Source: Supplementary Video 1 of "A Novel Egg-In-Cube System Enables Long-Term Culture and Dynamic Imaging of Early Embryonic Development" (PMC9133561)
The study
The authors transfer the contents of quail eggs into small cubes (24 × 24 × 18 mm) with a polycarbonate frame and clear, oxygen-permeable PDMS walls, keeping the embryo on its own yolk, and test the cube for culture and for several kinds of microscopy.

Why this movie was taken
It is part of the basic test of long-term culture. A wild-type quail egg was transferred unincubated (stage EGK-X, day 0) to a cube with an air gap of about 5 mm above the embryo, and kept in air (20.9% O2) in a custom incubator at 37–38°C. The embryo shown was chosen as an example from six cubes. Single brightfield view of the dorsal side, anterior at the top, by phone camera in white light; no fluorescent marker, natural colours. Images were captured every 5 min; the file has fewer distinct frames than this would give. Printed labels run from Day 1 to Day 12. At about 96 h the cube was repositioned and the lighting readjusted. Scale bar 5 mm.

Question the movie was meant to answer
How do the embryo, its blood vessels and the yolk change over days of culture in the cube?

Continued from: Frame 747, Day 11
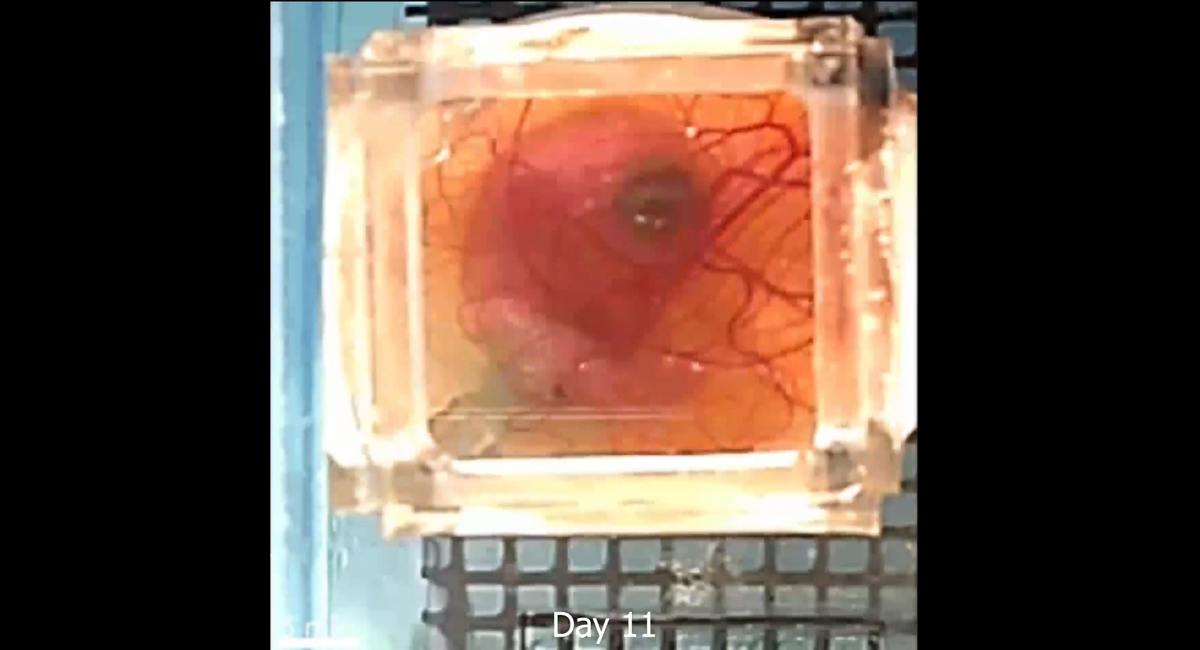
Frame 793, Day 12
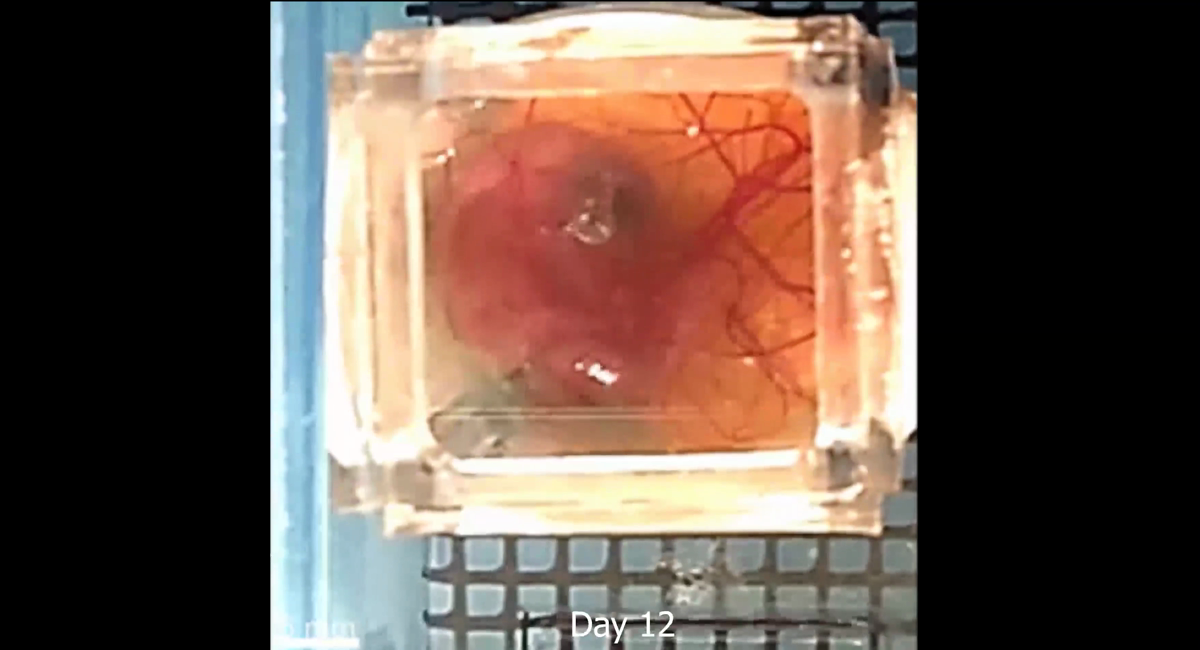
The embryo is shifting away from the thick, probably allantoic trunk and appears to draw that trunk's membrane with it. Its head moves stepwise, ending about 2 mm away, while the trunk's separate channels gather into a broad red bundle and the wavy branch below them straightens, as expected of flexible vessels pulled taut. Embryo movement, growth against the membranes or settling yolk could each do this. Apart from a small partial return, the drift does not reverse like the earlier swings, and the eye moves much less between views than at the start of Day 11, so it is weaker evidence of active motility.

The eye becomes veiled by pale tissue until its disc is indistinct. Eyelids or overlying membrane are possible, though glints cover part of it.

The trunk remains filled, but the posterior branch and the loops outside the arc fade. The embryo's bulk now covers some of them, yet reduced perfusion is possible, and no heartbeat or flow is resolved. The dark spot behind the head also fades, which weakens my feather-pigment guess.

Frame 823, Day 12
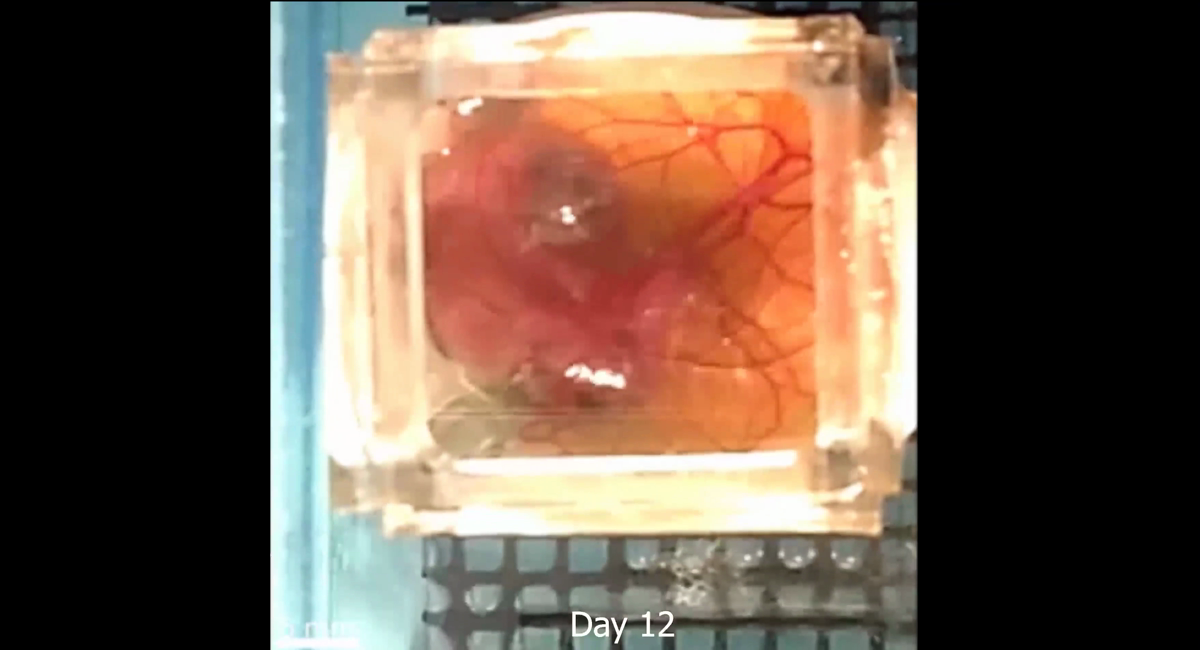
The embryo is still sliding away from the thick, probably allantoic trunk, and the membranes between them are probably under tension. The eye moves roughly another 1.5 mm, mostly in the first half, without a clear return swing, and the body now presses against the opposite wall. Embryo motility, crowding by growth or slow settling of the yolk remain possible; steady drift alone cannot prove that the embryo is alive.

The trunk's broad bundle separates into slender, nearly straight channels, while long glints come and go along it and fine striations fan out beside its anterior bend. This fits a flexible membrane being stretched and folded into ridges. The channels look thinner and paler, so stretching or reduced filling is possible; if this is the respiratory membrane, either could limit gas exchange.

A pink lobe emerges beside the trunk's inner end, probably body or allantois. Posterior vessels become traceable again, favouring concealment over lost filling earlier, though flow remains unresolved. The eye's rounded outline returns under a greyish veil, with eyelid or overlying membrane still possible.

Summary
A bird embryo feeds and breathes through membranes it spreads over its yolk, so embryo and circulation must grow together. On Days 1–2 a pale blastoderm about 3–4 mm wide spreads by epiboly until its margin reaches the visible yolk rim. Behind it, from late Day 2, a darker zone, probably the area vasculosa, widens by about 3 mm before forked vessels show on Day 3. By Day 4 blood outlines a curled embryo with paired, probable vitelline arteries, which thicken and branch on Days 4–5. The yolk meanwhile flattens and fills the cube. From Day 5 the embryo rocks within its membranes and a translucent dome, probably allantois, covers it. On Days 6–7 new vessels extend over the dome, and by late Day 8 a view lit through the cube shows them joined at one root near the belly, probably the chorioallantoic tree, above deeper yolk-sac vessels. The eye becomes pigmented and roughly half again as wide between early Day 7 and Day 10. Reversing head swings continue into Day 11. Later on Days 11–12 the embryo drifts against one wall, veiling its eye and stretching the opposite trunk. Neither heartbeat nor flow is resolved.

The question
The movie answers largely, for one embryo. It shows the blastoderm expanding, blood vessels appearing in two successive sets, the embryo enlarging and moving, and the yolk changing from a rounded body to a flattened one filling the window. Days 1–2 show epiboly, Day 4 the yolk-sac circulation, Days 6–8 the second vascular layer, and Day 12 an embryo crowding one side with vessels still filled. It does not show flow, artery versus vein, or the allantois's exact boundaries. The lighting, haze, Day 5 repositioning and a printed scale that then disagrees with the cube limit growth rates, and oxygenation cannot be judged. One embryo cannot show how reproducible this is, and viability on Day 12 remains unproven.

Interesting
Embryo movement changes character: rocking from Day 5, with swings of 2 mm or more still reversing on Day 11, gives way to mostly one-way drift later on Day 11 and on Day 12. This could mean crowding, settling or failing motility. I am confident of the change, not its cause. Video-rate imaging of heartbeat and movement, with brief neuromuscular blockade to isolate amnion contractions, would test it.

The vessels being stretched are probably the respiratory ones: the thick trunk bends, gathers and separates into straight channels on Days 10–12. Tension might narrow vessels and limit gas exchange. I am confident of the deformation, fairly confident that the trunk is allantoic, and unsure of any flow effect. Doppler OCT or labelled blood cells could measure diameter and velocity together, and dye injection would trace artery and vein.

A pale, greenish, vessel-poor area persists beside the posterior wall on Days 10 and 12, opposite the thick trunk. In the view lit through the cube that corner transmits light brightly beyond the yolk's edge, so clear fluid such as residual albumen, or background seen through the cube, is likelier than bare yolk. My confidence is moderate. Fluid sampling and comparison across the six cubes would distinguish these.

